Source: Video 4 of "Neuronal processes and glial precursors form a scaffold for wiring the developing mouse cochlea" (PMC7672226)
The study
The authors culture embryonic mouse cochleae and film spiral ganglion neurons (SGNs) as they extend peripheral processes from the ganglion, through the developing osseous spiral lamina, toward the organ of Corti. They track process tips to measure speed and directionality.

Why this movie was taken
It is one of three films of bulk-labelled processes at successive positions: R1 (beside the ganglion), R2 (osseous spiral lamina) and R3 (near the developing organ of Corti, more than 100 µm from the ganglion border). This is R3, in an untreated E15.5 Bhlhb5Cre;Ai14 explant, mid-base region. Cre switches on tdTomato in SGNs; glia and hair cells are not labelled. After the title card there is a single panel with inverted grey scale, so tdTomato appears dark. Confocal, 60x oil; stacks were taken every 7–14 min in the study. Printed clock, read as hh:mm, reaches 04:30. The scale bar's length is not stated for this movie; nor is orientation.

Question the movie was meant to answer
How do SGN peripheral processes behave over time in this region?

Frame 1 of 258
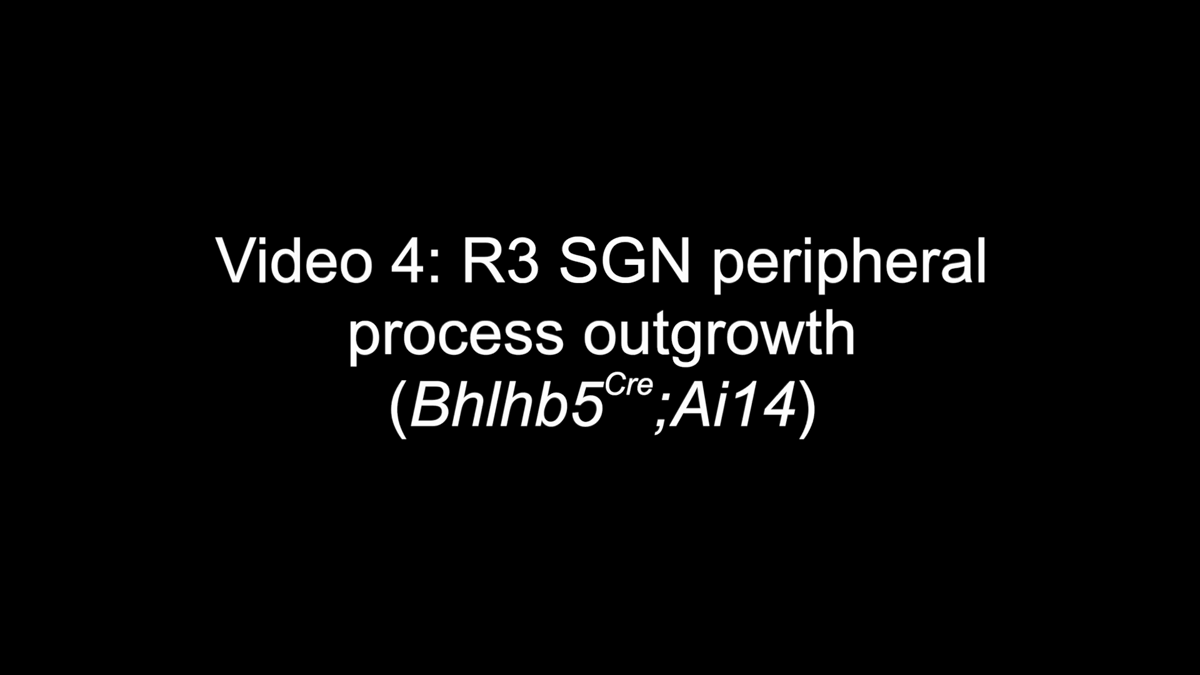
Spiral ganglion neurons are the bipolar cells that carry sound information from the cochlea to the brainstem. Each sends a central process toward the cochlear nucleus and a peripheral process through the developing osseous spiral lamina to the organ of Corti, where it will eventually contact hair cells. A growth cone at each tip drives extension: actin-based protrusions probe the surroundings, adhesions provide traction, and microtubules consolidate the new shaft behind. In the cochlea, other work shows that processes travel in fascicles amid otic mesenchyme and migrating glial precursors, which probably supply substrate and guidance.

At E15.5 the mid-base is still being innervated, so late-growing processes can follow earlier ones. This movie samples R3, the last stretch before the sensory epithelium, where a process might advance steadily, pause, turn or retract as it nears its target. Because Bhlhb5Cre switches on tdTomato in the neurons alone, the film will report neurite behaviour, while glia and hair cells remain invisible and their contacts must be inferred. Bulk labelling should also make single tips hard to follow inside bundles.

So far only the title card is shown, confirming region and genotype; it says nothing yet about the neurons' state.

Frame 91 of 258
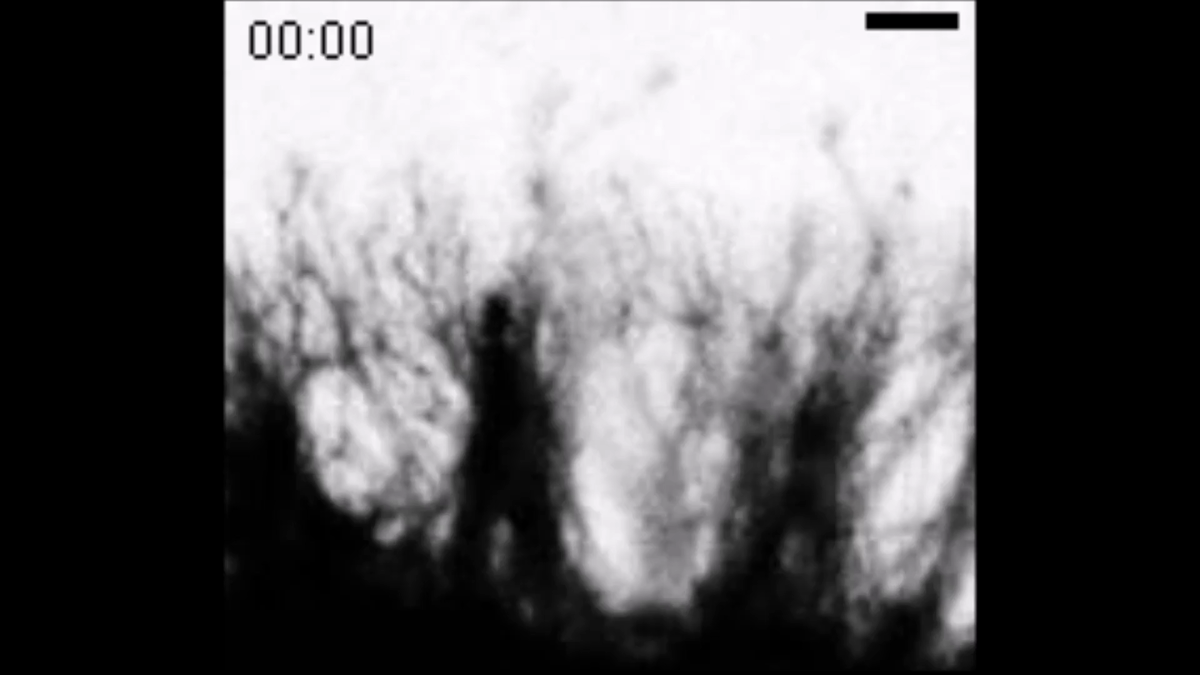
The spiral ganglion neurons have already sent many of their peripheral processes this far as thick fascicles, which break up into finer strands at the growing front. The tdTomato is dense and probably saturated toward what must be the ganglion side, then thins to single processes facing unlabelled tissue, presumably toward the organ of Corti. A few pioneers run well ahead of the rest, and some end in small swellings that are probably growth cones. One such swelling lies far ahead of the central island, and a faint oblique strand runs up to it from the central fascicle, so it is probably the tip of a process whose shaft is partly out of focus.

Between the fascicles lie rounded, tdTomato-poor islands crossed by thin strands. Otic mesenchyme and glia probably fill them, so bundling may reflect both adhesion between neurites and confinement to corridors between these cells. The strands bridging the islands suggest that some processes leave one bundle and cross toward another. Fraying near the target would let individual processes sample their surroundings separately, but this is the 00:00 starting point, so it cannot show which tips are advancing, paused or retracting.

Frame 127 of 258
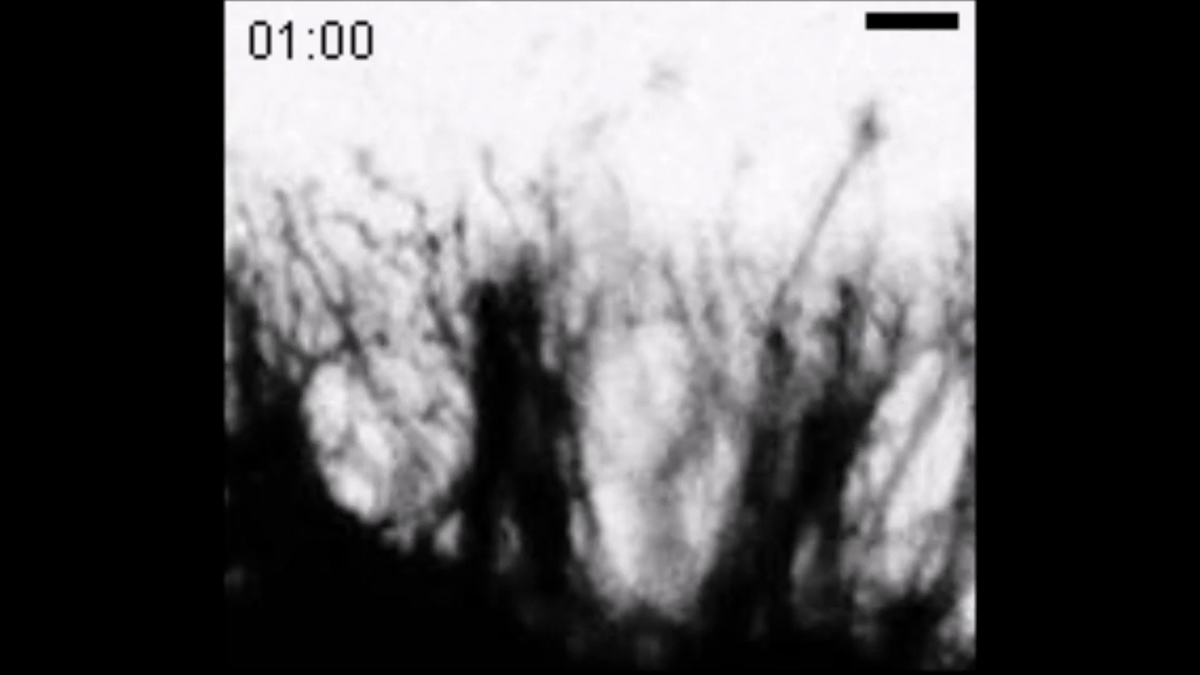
The spiral ganglion neurons are advancing unevenly: a few peripheral processes move quickly while the fascicles behind them hold their layout. The pioneer ahead of the thick central bundle shows this best. Its swollen tip creeps until 00:20, then covers almost a full scale-bar length in 20 minutes and reaches the edge of the view by 00:40. Its distal shaft is gone by 00:50, within a single 10-minute step, so it either retracted quickly or left the imaged depth.

Ahead of the next fascicle, across the central island, another swollen tip hovers with no steady gain until 00:30 and is then lost. A second neuron's process curves toward the same place by 00:40, then pulls nearly straight by 01:00 as its tip moves forward, ending in a broad growth cone. Straightening suggests that the growth cone is gripping its substrate and pulling on the shaft, probably through actomyosin and adhesions. The small tdTomato-positive spot ahead of the island hardly moves, and the oblique strand pointing to it shows again at 01:00, so it is more likely a paused tip than a shed fragment.

At the frayed front, strands bend and swap positions with little net gain, consistent with local exploration. The tdTomato-poor islands persist, so the surrounding cells probably form a comparatively stable scaffold.

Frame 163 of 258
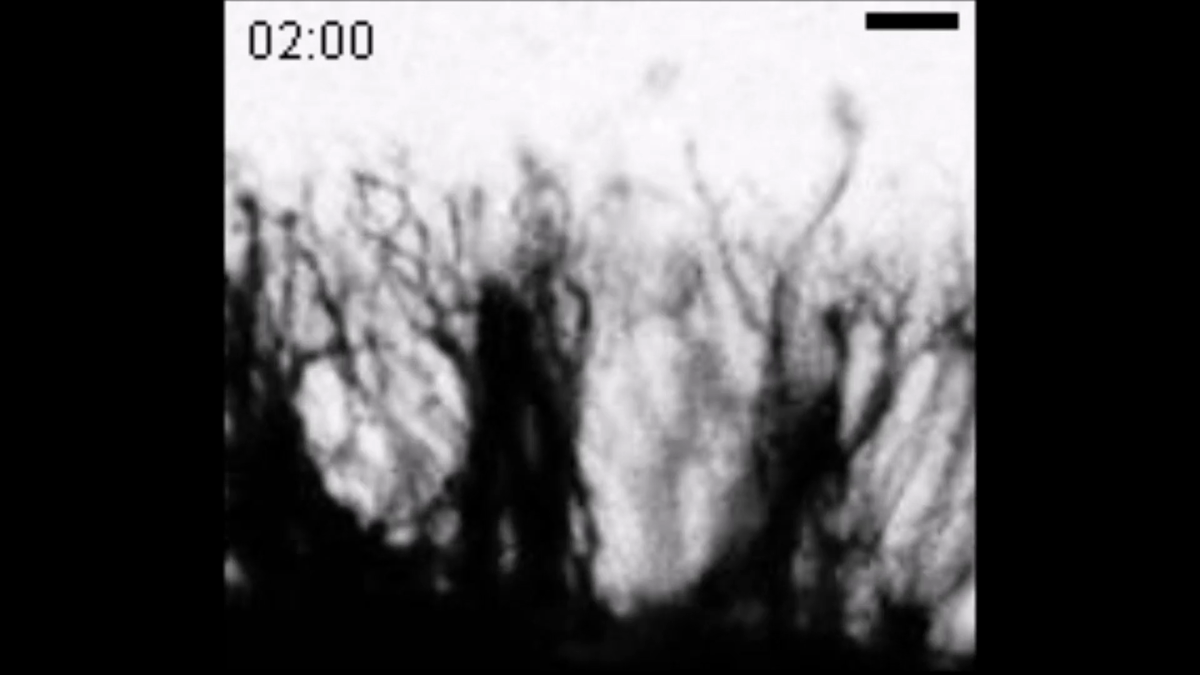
The spiral ganglion neurons are still extending and withdrawing their peripheral processes near the target, with little net gain for most of them. The long straight process nudges forward until about 01:10, then shortens by roughly 0.8 of a scale bar by 01:40. Its remaining shaft stays sharp and dense, so this is more likely retraction than a change of depth. A process in the same place, probably the same one regrowing from that shaft, has a swollen tip by 01:50 and by 02:00 reaches about as far as it did an hour earlier. Its shaft now curves, so the tension I inferred from its straightening was either temporary or has been redirected by new adhesions.

At the frayed front, another process turns sideways. From 01:00 to 01:30 its tip arches about one scale bar along the front, over its neighbours rather than toward the target, then fades back. Its stub swells near 01:50 and closes into a loop with crossing strands by 02:00, so this excursion was not stabilised.

A thinner process beside the long one gains ground more steadily, by roughly half a scale bar, so tips in the same region are probably responding independently. The spot ahead remains almost stationary, and its oblique strand shows again at 01:40, which favours a stalled tip. The fascicle trunks hold their layout, so remodelling remains concentrated at the distal ends.

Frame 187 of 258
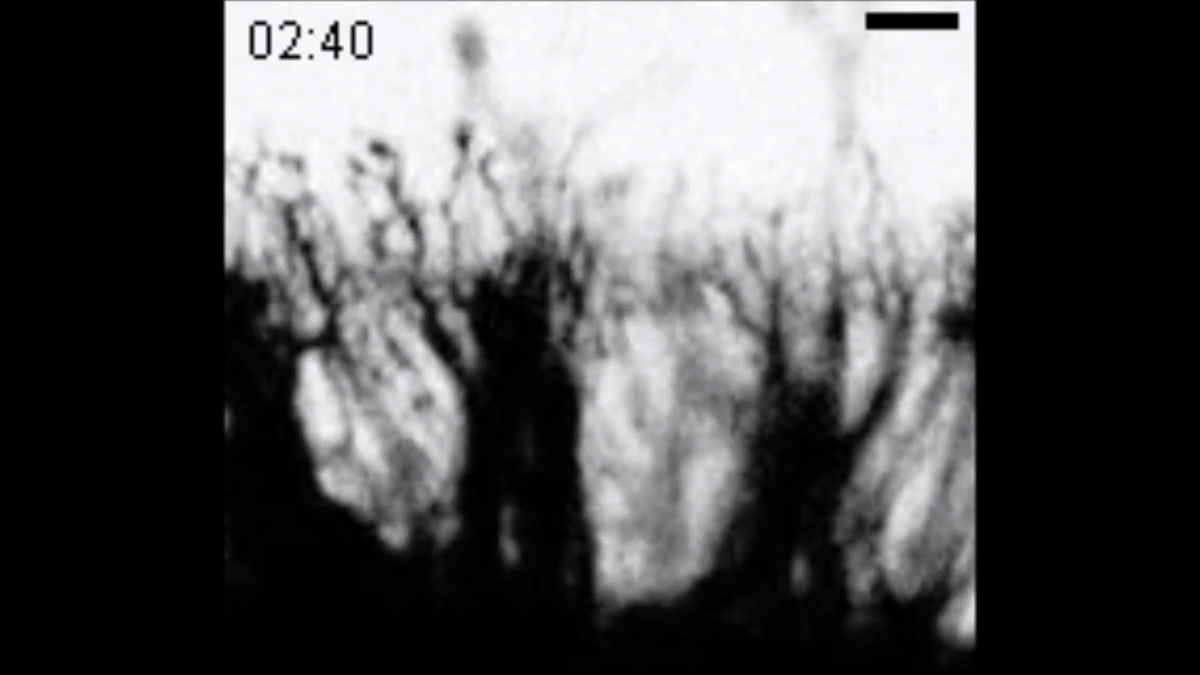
The spiral ganglion neurons launch a second pioneer while others lose ground, so extension near the target looks more like independent bursts than a front moving together. Ahead of the left-central fascicle, one process drives its swollen tip forward almost straight, covering roughly 1.3 scale-bar lengths between 02:10 and 02:40, a pace like that of the first pioneer's burst. A second process forks behind it at 02:20, then extends with a compact tip along nearly the same line, perhaps following the pioneer or a shared substrate.

The regrown long process also advances. Its growth cone splays into a fork at 02:20 and reaches the edge of the view by 02:40, with a faint, broadened shaft, so its earlier shortening was not a lasting stop. The thinner neighbour I called steadier is no longer distinct after 02:10, and the nearly stationary spot fades over the same 10–20 minutes. Strands all along the front darken together at 02:10, so a shift in imaged depth probably explains part of both losses.

The loop at the front opens as strands gather into a thicker stem with two tips, probably neurites zippering together by adhesion. These tips are rounder and shorter by 02:40, suggesting a pause.

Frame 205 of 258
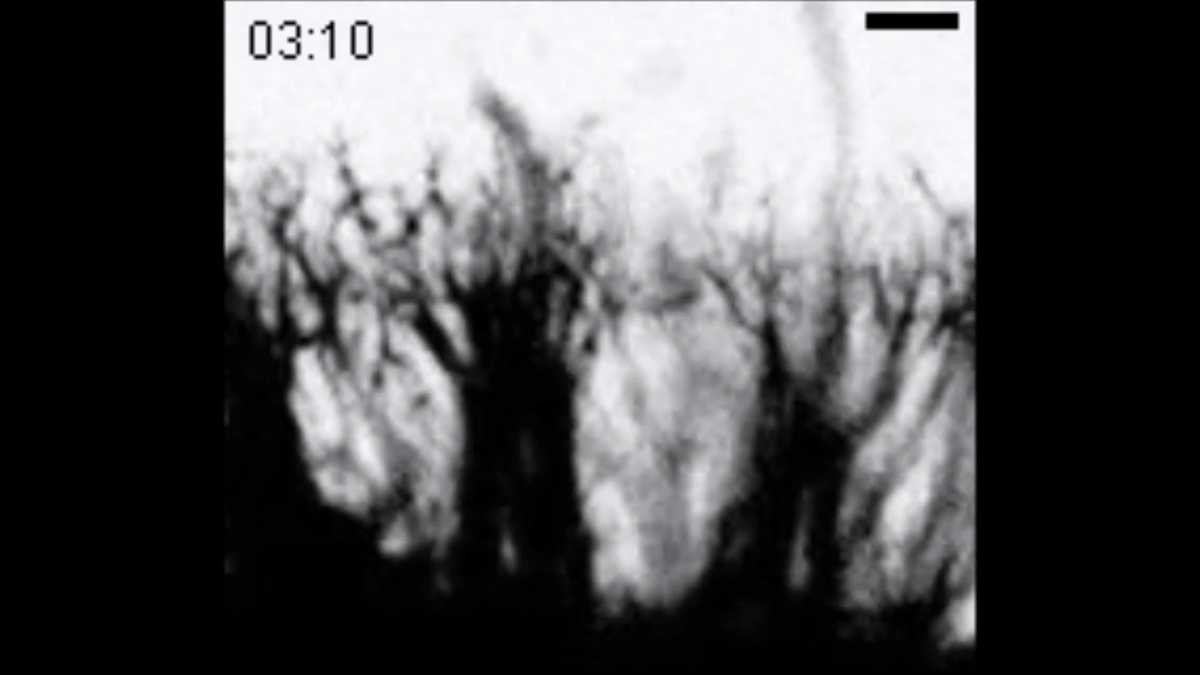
The spiral ganglion neurons keep sending individual processes toward the target while others near the front extend and withdraw. The second pioneer's tip is at the edge of the view at 02:50 and gone by 03:00. At 02:50 a pale shaft runs from it almost straight back to the compact tip behind, while a swollen tip rising from the thick central bundle meets it obliquely. By 03:00 the oblique route is the thick one and the straight one is barely visible. A follower from the central bundle has therefore probably joined the pioneer, although both strands could belong to one branched process. The compact tip shrinks back by 03:00, and a thin tip extends at nearly the same place by 03:10.

The pioneer's distal shaft is no longer visible at 03:10, but a thick tapered process now lies along its oblique base. Followers may be growing along the pioneer, or its shaft may be retracting and thickening; changing focus could contribute.

The two-tipped stem opens into separate arms at 02:50. One lengthens and probably forks at its tip, while the other fades back, as if adhesion and microtubule support favoured one branch. By contrast, the long process keeps its shaft after its tip leaves view, so its second advance has outlasted the first. The fascicles behind hold their layout.

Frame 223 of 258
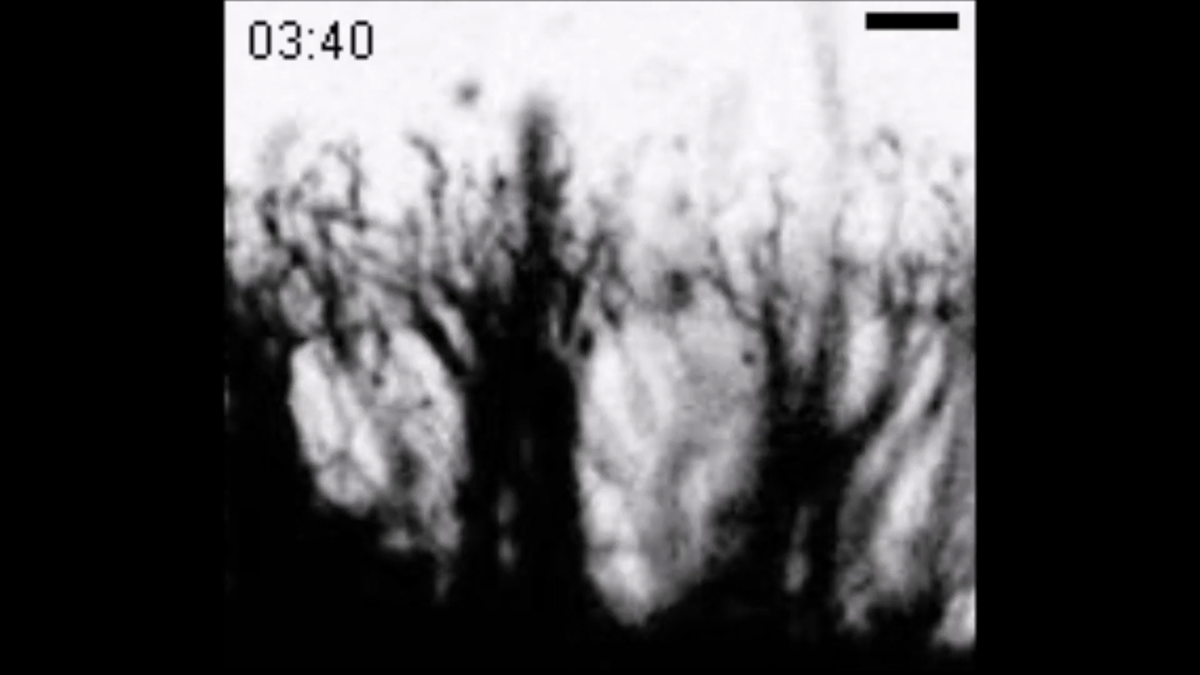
The spiral ganglion neurons rebuild their leading process into a thick, upright shaft that probably contains several neurites. By 03:20 the tapered process along the second pioneer's oblique base is gone. A pale upright stump stands beside its line and reaches almost as far, while a small tdTomato-positive spot sits close to where its tip had been. The process may have withdrawn, leaving a piece of its tip behind, or swung upright as it lost its distal hold. The spot barely moves up to 03:40, so it may be a shed fragment, or a tip whose shaft lies out of focus.

From the stump, a thick shaft becomes denser and straighter by 03:30, then inches forward by 03:40, about a quarter of a scale bar. Neurites entering from the central fascicle and zippering together could explain this faster thickening than tip advance, although a change in depth could add to it.

Along the neighbouring front, the forked tips seen at 03:10 shorten or rearrange, then slender, curved tips project ahead by 03:40. Oblique strands now cross between bundles, consistent with renewed lateral exploration. The long process keeps a faint shaft, and the fascicle trunks hold their layout.

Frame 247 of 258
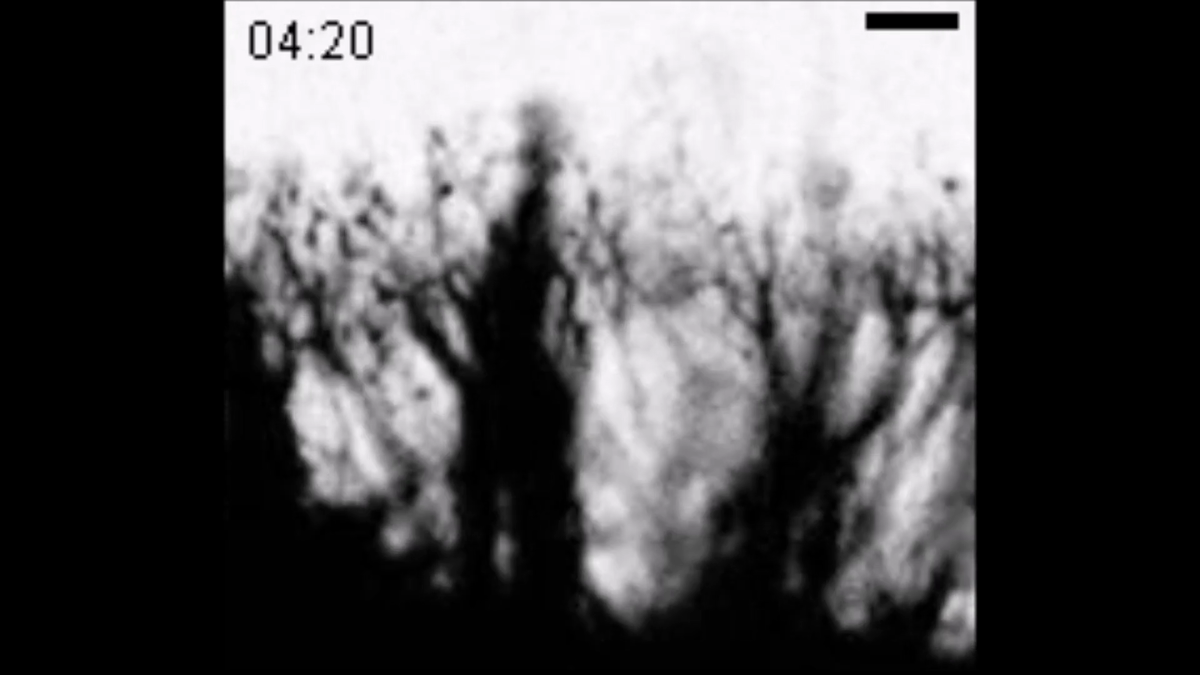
The spiral ganglion neurons stall their newest leading bundle and build up behind it. The bundle keeps its reach throughout, but by 04:00–04:10 its distal part pales while the shaft behind becomes denser and wider, so the dense part now ends bluntly. By 04:20 it tapers from a broader base to nearly its earlier tip. Some neurites probably withdrew from the end while others joined from the central fascicle, though a depth shift could contribute. The spot ahead drifts toward the bundle's tip after 03:50, by about a third of a scale bar, pales at 04:10 and is gone by 04:20. A fragment carried or taken up by unlabelled cells would do this, as would a tip reeled in on a shaft out of focus.

Beside the bundle, a slender process forks by 03:50 and spreads its tip by 04:00, like a growth cone sampling its surroundings. By 04:10 that tip is lost, with a small spot left at its place for one time point. The shaft behind persists, marked by a compact swelling, and carries a thin new tip by 04:20, so it probably lost only its end.

The long process's distal shaft pales at 04:10 and is almost gone by 04:20, leaving a rounded swelling on its line, possibly a retraction bulb; its second advance was longer-lived, but perhaps not stable. Meanwhile, faint, fine strands arch ahead of the central island from 03:50, so exploration continues there, while the fascicle trunks persist.

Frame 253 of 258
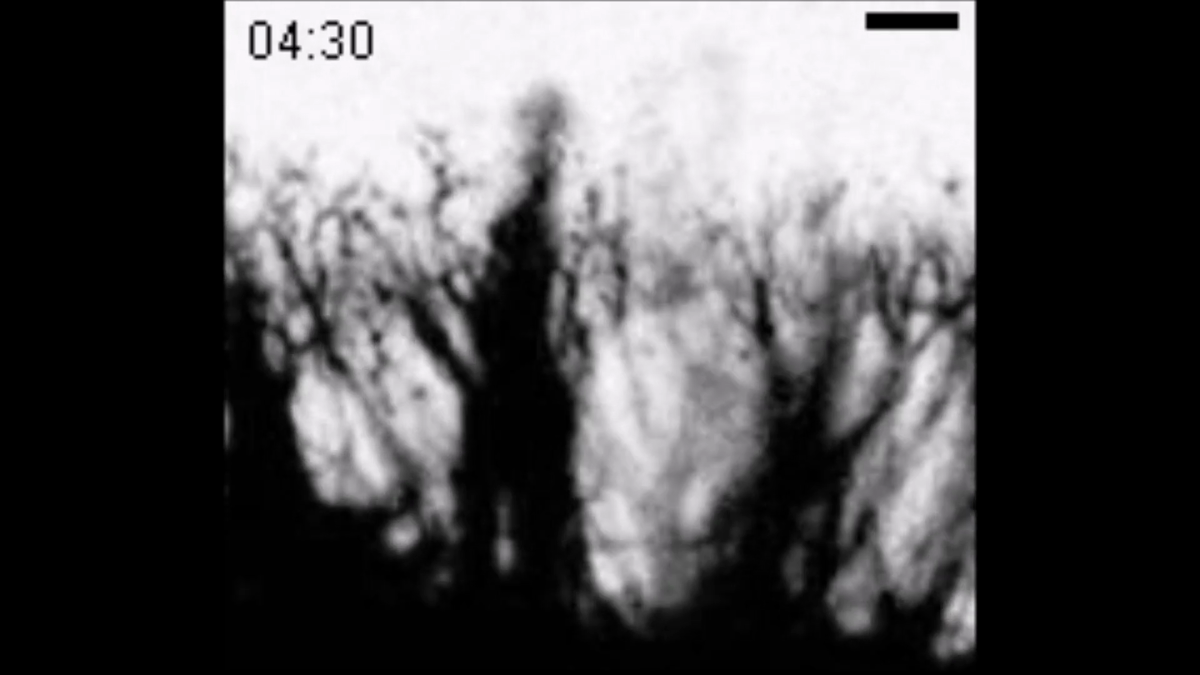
The spiral ganglion neurons end the film still remodelling their peripheral processes, with no sign of settling. The leading bundle's tip edges forward and rounds up, but its distal stretch is paler and the dense part ends further back. A few neurites may be advancing while others withdraw, although a depth shift would look similar.

Beside it, the thin strand with the compact swelling becomes a kinked, beaded process with a forked tip at about the same reach, as if a growth cone had reopened to sample new directions. Along the neighbouring front, a slender process now arches back toward the ganglion, or two neurites meet tip to tip. The rounded swelling on the long process's line gives way to an oblique streak, which weakens my retraction-bulb reading.

Over 4.5 hours, the fascicle trunks persisted while distal tips advanced in bursts, turned, stalled, branched and withdrew. The zone behind those tips did not stand still: its tdTomato signal roughly doubled while that of the central island changed little, so more processes probably arrived and filled in the front, although jumps at 01:30 and 02:10 suggest that shifts in depth added to this. The edge of dense growth gained about 0.6–0.8 of a scale bar at the central fascicle and island, and little at the flanks. Single tips in this region therefore look exploratory and often reversible, over a slower build-up of the whole. Hair-cell contact cannot be judged because those cells are unlabelled.

